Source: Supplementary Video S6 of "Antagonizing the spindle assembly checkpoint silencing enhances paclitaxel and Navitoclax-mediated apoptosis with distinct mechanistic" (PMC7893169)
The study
The authors work with NCI-H460 human non-small cell lung cancer cells. They use siRNA to knock down p31comet, a Mad2-binding protein that helps switch off the spindle assembly checkpoint, combine this with drugs, and follow single cells by time-lapse imaging.

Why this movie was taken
It is the example of the combined treatment, p31comet siRNA plus 3.5 µM Navitoclax, a BH3-mimetic that blocks the anti-apoptotic proteins Bcl-2, Bcl-XL and Bcl-w. Other movies show control siRNA and each treatment alone. Navitoclax was added 24 h after transfection. The image is a single panel in differential interference contrast (DIC, grey), with no fluorescent marker, taken with a 63x objective. The methods give one frame every 10 min; the printed clock runs from 00:00 to 02:40, read as hours:minutes. It is a cropped view, with parts of other cells at the edges. No scale bar is shown.

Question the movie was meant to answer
What does a cell given both treatments do over time, judged by its shape, and how long does each stage take?

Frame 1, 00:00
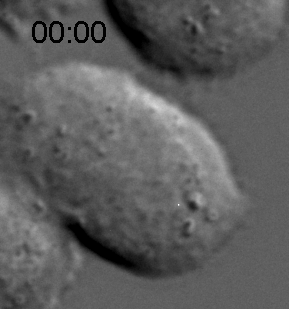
The cell in the centre is a living NCI-H460 lung cancer cell, still intact and showing no sign of death. It is ovoid and thick, with steep, smooth flanks that give strong DIC shading, a tapered end that probably still holds the substrate, and no membrane blebs. Vesicles or granules gather toward its two ends, leaving a fairly even central region where I cannot make out a clear nuclear envelope, nucleoli or aligned chromosomes. It may be rounding up for mitosis, but without a DNA marker this frame cannot distinguish that from a plump interphase cell.

In a normal mitosis, unattached kinetochores drive Mad2 into the checkpoint complex that restrains APC/C. p31comet helps dismantle that complex once chromosomes attach, so APC/C can trigger anaphase and mitotic exit. Depleting p31comet should therefore prolong mitosis. In other work, arrested cells gradually lose Mcl-1 and lean more on Bcl-XL to keep Bax and Bak from permeabilising mitochondria. Navitoclax blocks Bcl-XL, Bcl-2 and Bcl-w, so it should lower the threshold for apoptosis during such a delay.

The movie therefore tests whether this cell divides, slips out of mitosis undivided or dies, and when. Rounding, a metaphase plate, furrowing or blebbing would be the shape readouts.

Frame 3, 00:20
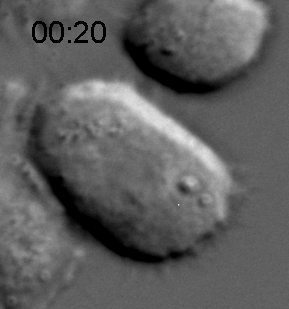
The cell is pulling in its margins and becoming thicker, mostly in the second ten minutes. Its body narrows, the end that merged with the neighbouring cells gains a steep edge of its own, and the tapered end blunts, leaving fine retraction fibres that probably still tether it to the substrate. Stronger DIC shading along both flanks fits greater height, though a focus shift could add to it.

Actomyosin contraction with loss of focal adhesions probably drives this. Mitotic rounding would use it, with RhoA and ROCK stiffening the cortex, but so would early apoptotic shrinkage, in which caspases are known to activate ROCK1. Faint straight bands crossed the cell at 00:10, possibly chromosomes, but they are not clear now, so I cannot stage it. The adjacent cell rounds up over the same interval, which could reflect a shared drug response or coincident mitosis. The cortex shows no blebs or furrow, so neither death nor division is established yet.

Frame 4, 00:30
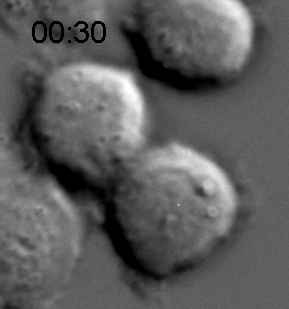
The central cell is dividing: within ten minutes its equator has furrowed in from both flanks, leaving two rounded, roughly equal daughters joined by a narrow neck. In animal cells the anaphase midzone activates RhoA at the equator through Ect2, and an actomyosin ring draws the membrane in, which fits this speed and symmetry. The two vesicles at the distal end stay in that daughter, and the cell ends have moved apart, as expected if the spindle elongated.

Furrowing normally follows APC/C-driven loss of securin and cyclin B, so this cell has probably satisfied or overcome its checkpoint despite p31comet siRNA. How long it was delayed is unknown, because its mitotic entry was not filmed. The contraction at 00:20 now looks like late mitosis, probably anaphase, rather than early apoptotic shrinkage, and the 00:10 bands may have been separating chromosomes. Neither daughter shows clear apoptotic blebbing, so any death would now follow division. Abscission is not established.

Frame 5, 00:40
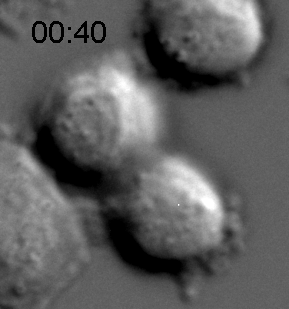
Both daughters are still contracting instead of starting to flatten, and the furrow between them has deepened. The distal daughter has drawn in on most sides and covers clearly less area, leaving short, knobby processes along its outer margin. The other daughter also looks smaller and steeper, with a granular, rounded part set against a tall, smooth flank. The neck is now a dim, out-of-focus zone, so the ring has probably closed further, but a thin intercellular bridge could persist and abscission cannot be judged.

Continued cortical actomyosin tension would explain this. The knobs could be retraction fibres, or the polar blebs that dividing cells often use to release cortical pressure during cytokinesis. Early apoptotic shrinkage and blebbing, with Navitoclax removing Bcl-XL protection, would look similar; the smaller outlines may reflect volume loss or just taller cells. Neither daughter is blebbing all over or fragmenting, so death is not established. Whether they respread or bleb further will decide between these.

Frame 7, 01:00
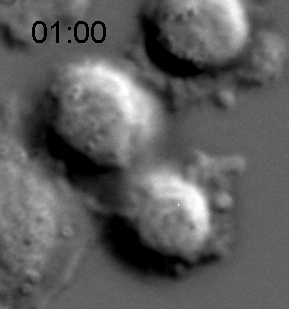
The distal daughter is now pushing out membrane along its outer pole while its body keeps drawing in. At 00:50 the short knobs had become several rounded, bleb-like lobes. By 01:00 they have largely given way to a low, ragged apron with one round knob, beside a smaller, steep cell body. This favours protrusions over the passive retraction fibres considered at 00:40. Blebs typically cycle within a minute or two, so successive frames probably catch different ones.

Confinement to the pole fits cortical pressure being released there and perhaps a first attempt to respread, with Rac-driven actin replacing blebs. Early apoptosis, with caspase-activated ROCK1 contracting the cortex, remains plausible because the body is still shrinking. The other daughter stays tall and granular without comparable blebbing, and the rounded neighbouring cell puts out similar low lobes. The dim zone between the daughters still hides whether a bridge persists. No cell has fragmented, so death remains unproven.

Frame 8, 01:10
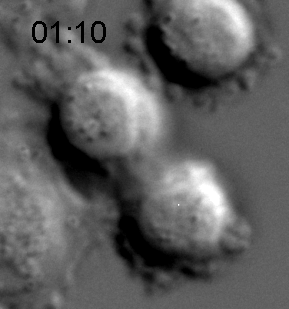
Both daughters are now remodelling their outer margins, which looks more like a shared post-mitotic programme than one failing cell. The distal daughter has withdrawn the apron and round knob from its outer flank. Within the same ten minutes it has pushed out a granular lobe further round the pole and a ragged, knobby fringe along another side. The other daughter, quiet at 01:00, now spreads a low, textured veil from its own outer pole, while its granular body becomes rounder.

Protrusions facing away from the division plane in both cells fit the start of respreading, probably Rac- and Arp2/3-driven ruffling mixed with blebs from a still-contractile cortex. The distal body is no longer shrinking and looks slightly broader, which weakens the case for apoptotic contraction made at 01:00. The neighbouring rounded cell, however, now carries small knobs around much of its visible margin, so a drug-induced blebbing response remains possible. Neither daughter has flattened or fragmented, and the bridge remains unresolved.

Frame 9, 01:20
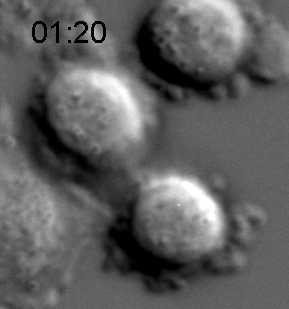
Both daughters are rounding up again instead of respreading, and the distal one now blebs around much more of its edge. Over these ten minutes its angular body has become a smooth, compact dome, and its single granular lobe has given way to clusters of knobs along the outer pole and both flanks. The other daughter has lost its stepped side to become one smooth ovoid, its polar veil has largely withdrawn, and small lobes now show on another flank. My 01:10 reading of early respreading therefore looks weaker.

High actomyosin tension probably persists, detaching membrane from a contracted cortex. Staying round about 50 minutes after furrowing does not by itself point to death: in this study's movie of p31comet siRNA alone, daughters stay round with a few small blebs for roughly 80 to 120 minutes and then flatten, so slow mitotic exit fits well. Early apoptosis remains possible, because the blebbing is wide and daughters in the Navitoclax-only movie begin to flatten after 40 to 60 minutes. Neither daughter here has fragmented. The neighbouring cell, with a large new lobe, behaves similarly. A faint, tapered link remains between the sisters, possibly the intercellular bridge.

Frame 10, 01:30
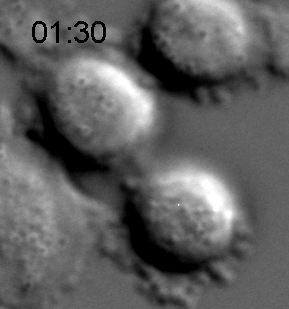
Both daughters stay rounded, but their blebbing is not escalating. The distal daughter has taken back most of the knobs on its free flank, while the lower part of its outer margin still carries a ragged, knobby fringe. Its body stays domed and looks slightly broader and more granular. The other daughter is also no longer smaller: it has lost the small lobes on one flank, where its body now bulges into a blunt corner.

Losing blebs within ten minutes suggests that actin and myosin can still rebuild the cortex beneath them and pull them in, which needs ATP and a largely intact membrane. Returned cytoplasm could explain the broader bodies, though a focus shift could add to it. Early apoptosis gains no support here, since caspase-driven contraction should bring further shrinkage and then fragmentation, and neither is visible. Slow mitotic exit under high cortical tension fits better so far. The neighbouring cell keeps its knobs, and the link between the daughters is too dim to judge.

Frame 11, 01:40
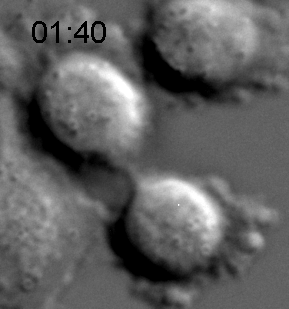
The distal daughter has resumed strong protrusion, now mainly from its free outer flank, while its main body stays rounded. Within ten minutes, the flank that had largely cleared by 01:30 has put out several long lobes and a round, bleb-like knob. Much of the lower fringe has meanwhile withdrawn, leaving one thick lobe. This shift from site to site suggests a living, contractile cortex that keeps failing and repairing locally. The lobes reach further than before, so the calming I described at 01:30 was only temporary.

The other daughter's body has lost its blunt corner and is a smooth ovoid, but low lobes lie around its outer pole. They are probably its own renewed fringe, though they adjoin the neighbouring cells and could belong to one of them. The distal daughter now tapers to a point facing its sister, continuous with a faint link, which suggests that an intercellular bridge still tethers them, though overlapping membrane could look similar. The neighbouring rounded cell is broader, with a lower fringe replacing some knobs, possibly beginning to spread. Persistent polar blebbing fits either delayed mitotic exit or early apoptosis; no cell has fragmented.

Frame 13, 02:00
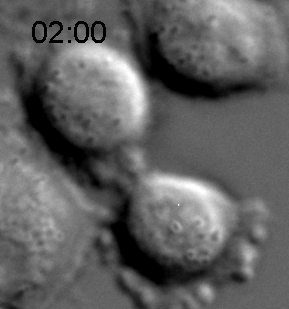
The distal daughter keeps blebbing without collapsing or breaking up, now 90 minutes after its furrow appeared. By 01:50 its long lobes had drawn closer to the body. By 02:00 rounded knobs ring the outer pole and lower margin, with new ones on the flank facing the flat neighbour. Its body is slightly broader and bulges into a blunt shoulder, so this interval lacks the steady shrinkage expected of advancing apoptosis. Several ring-like vesicles stand out inside it, probably endosomes or vacuoles, though focus may have revealed them.

The other daughter is still a tall dome, but it is slowly broadening, nearly 10% wider across its flanks than at 01:40. A low, ragged fringe with finger-like points lay beyond its outer pole at 01:50, and by 02:00 a more even textured sheet replaces it. This probably is the sister feeling out the substrate with a new actin-driven margin, although the adjoining flat cell could supply part of the sheet. Small lobes now fill the gap between the sisters; they could be blebs or remodelling bridge membrane, and abscission is still unresolved.

The rounded neighbour has lost its fringe and looks broader and smoother, which weakens my idea of a shared drug-induced blebbing response. Delayed respreading and slow early apoptosis both remain possible for the daughters.

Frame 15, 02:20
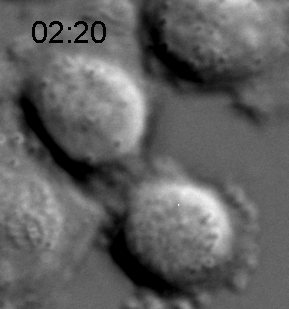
The distal daughter has replaced its separate blebs with a low, continuous skirt, while its body stays contracted. By 02:10 the knobs on the outer flank had largely given way to a thin, curved lobe. By 02:20 a low apron with a beaded rim runs round the outer pole, a few knobs remain below, and the blunt shoulder has been drawn back into a compact dome. Rac- and Arp2/3-driven actin is probably pushing out the apron while myosin still holds the body round. The similar apron at 01:00 did not last, so this may be another failed attempt to respread.

The other daughter was still a steep ovoid at 02:10, but its outer pole has since become lower and its surface more granular, perhaps the first relaxation of its cortex. The rounded neighbour also extends a flat lobe, which fits respreading, though a focus shift may soften these edges.

Neither daughter has fragmented 110 minutes after furrowing, which favours delayed mitotic exit slightly over apoptosis. Abscission remains unresolved.

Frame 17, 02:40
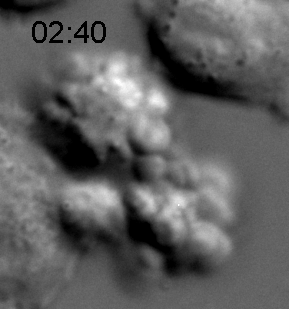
Both daughters now die, one after the other, with the shape changes of apoptosis. By 02:30 the distal daughter's compact dome has broken into an irregular body with large, rounded lobes. Its sister is still intact then and looks as if it is respreading: it has become broad and low, and its outer pole slopes into a wide, textured sheet. By 02:40 that sister has also collapsed into a cluster of blebs, the sheet around it has gone, leaving bare substrate, and the distal daughter's remains lie in several lobes, some apparently separate. Part of the sheet may have belonged to an adjoining cell.

Collapse within one frame interval, from a compact dome in one sister and a spreading cell in the other, fits a threshold event: Bax and Bak probably permeabilise mitochondria, caspase-3 activates, and cleaved ROCK1 drives cortical contraction (PMC11139034). In vincristine-treated leukaemia cells, sisters' times to death are strongly correlated (PMC6303304), perhaps because they inherit similar levels of apoptotic regulators. Low Mcl-1 plus Navitoclax could explain the sensitivity here, but neither is measured.

The sister's flattening suggests that slow mitotic exit was at least partly under way when it died, so the earlier reversible blebbing need not have been apoptotic. Death came about two hours after furrowing, so this is post-mitotic death. The neighbouring cells show no such collapse.

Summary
A dividing cell rounds up, waits until the checkpoint releases APC/C, separates its chromosomes and closes an actomyosin ring, after which its daughters normally respread. Depleting p31comet should slow checkpoint release, and Navitoclax should leave mitochondria less protected from Bax and Bak.

Here the cell was intact at 00:00, drew in its margins by 00:20 and furrowed symmetrically by 00:30. Both daughters then stayed round, and the distal one pushed out and withdrew blebs and ragged aprons, mainly at its outer pole. This reversibility implies a living, contractile cortex. The distal daughter never flattened. Its sister broadened slowly and, between 02:20 and 02:30, became low and broad as if respreading. The distal daughter collapsed into large lobes by 02:30 and its sister into a cluster of blebs by 02:40, while neighbouring cells showed no such collapse. The abruptness and shape fit apoptosis, probably triggered when mitochondria were permeabilised, but no caspase or mitochondrial signal was recorded. Whether abscission finished remains unresolved.

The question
The movie answers this partly. The cell divides into two, and both daughters die after division with apoptotic shapes. Contraction to furrow takes about 10 to 20 minutes (00:20 and 00:30). The distal daughter then remains rounded and blebbing for about 100 minutes (00:40 to 02:20); its sister stays domed until about 02:10 and then flattens for 10 to 20 minutes. They die about 120 and 130 minutes after the furrow is first seen (02:30 and 02:40), each collapsing within one 10-minute interval.

Mitotic duration cannot be measured, because entry was not filmed and chromosomes are not clearly visible. In the study's example of Navitoclax alone, the daughters flatten and collapse only about 23 to 24 hours after division. With p31comet siRNA alone, both daughters flatten and live past 12 hours; one apparently divides again, and both of its daughters collapse about an hour later. Death came sooner after the first filmed division with the combination, but early post-mitotic death can also occur without Navitoclax, and one example per treatment cannot show which treatment caused it.

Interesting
First, the sisters died within about 10 minutes of each other although one was still rounded and blebbing and the other was flattening. They may have inherited similar levels of apoptotic regulators, or shared signals through a persistent bridge. The timing is clear, the cause a guess. Tracking many sister pairs with a caspase reporter, and testing bridge continuity with photoactivated GFP, would separate these.

Second, the long rounded stage may come from p31comet loss more than from dying. Daughters stay round for 80 to 120 minutes after furrowing with p31comet siRNA alone, but begin to flatten after 40 to 60 minutes with Navitoclax alone. Confidence is low with one cell each. A cyclin B1 reporter, with and without a caspase inhibitor, would show whether slow mitotic exit or sublethal caspase activity keeps the cortex tense.

Third, a neighbouring cell rounded and blebbed over the same period but was broader and smoother by 02:40. Cells may differ in siRNA uptake, mitotic history or Mcl-1 level, and blebbing alone may not predict death. Confidence is moderate, since the cell is cropped. Longer tracking followed by staining the same cells for p31comet and Mcl-1 would test this.

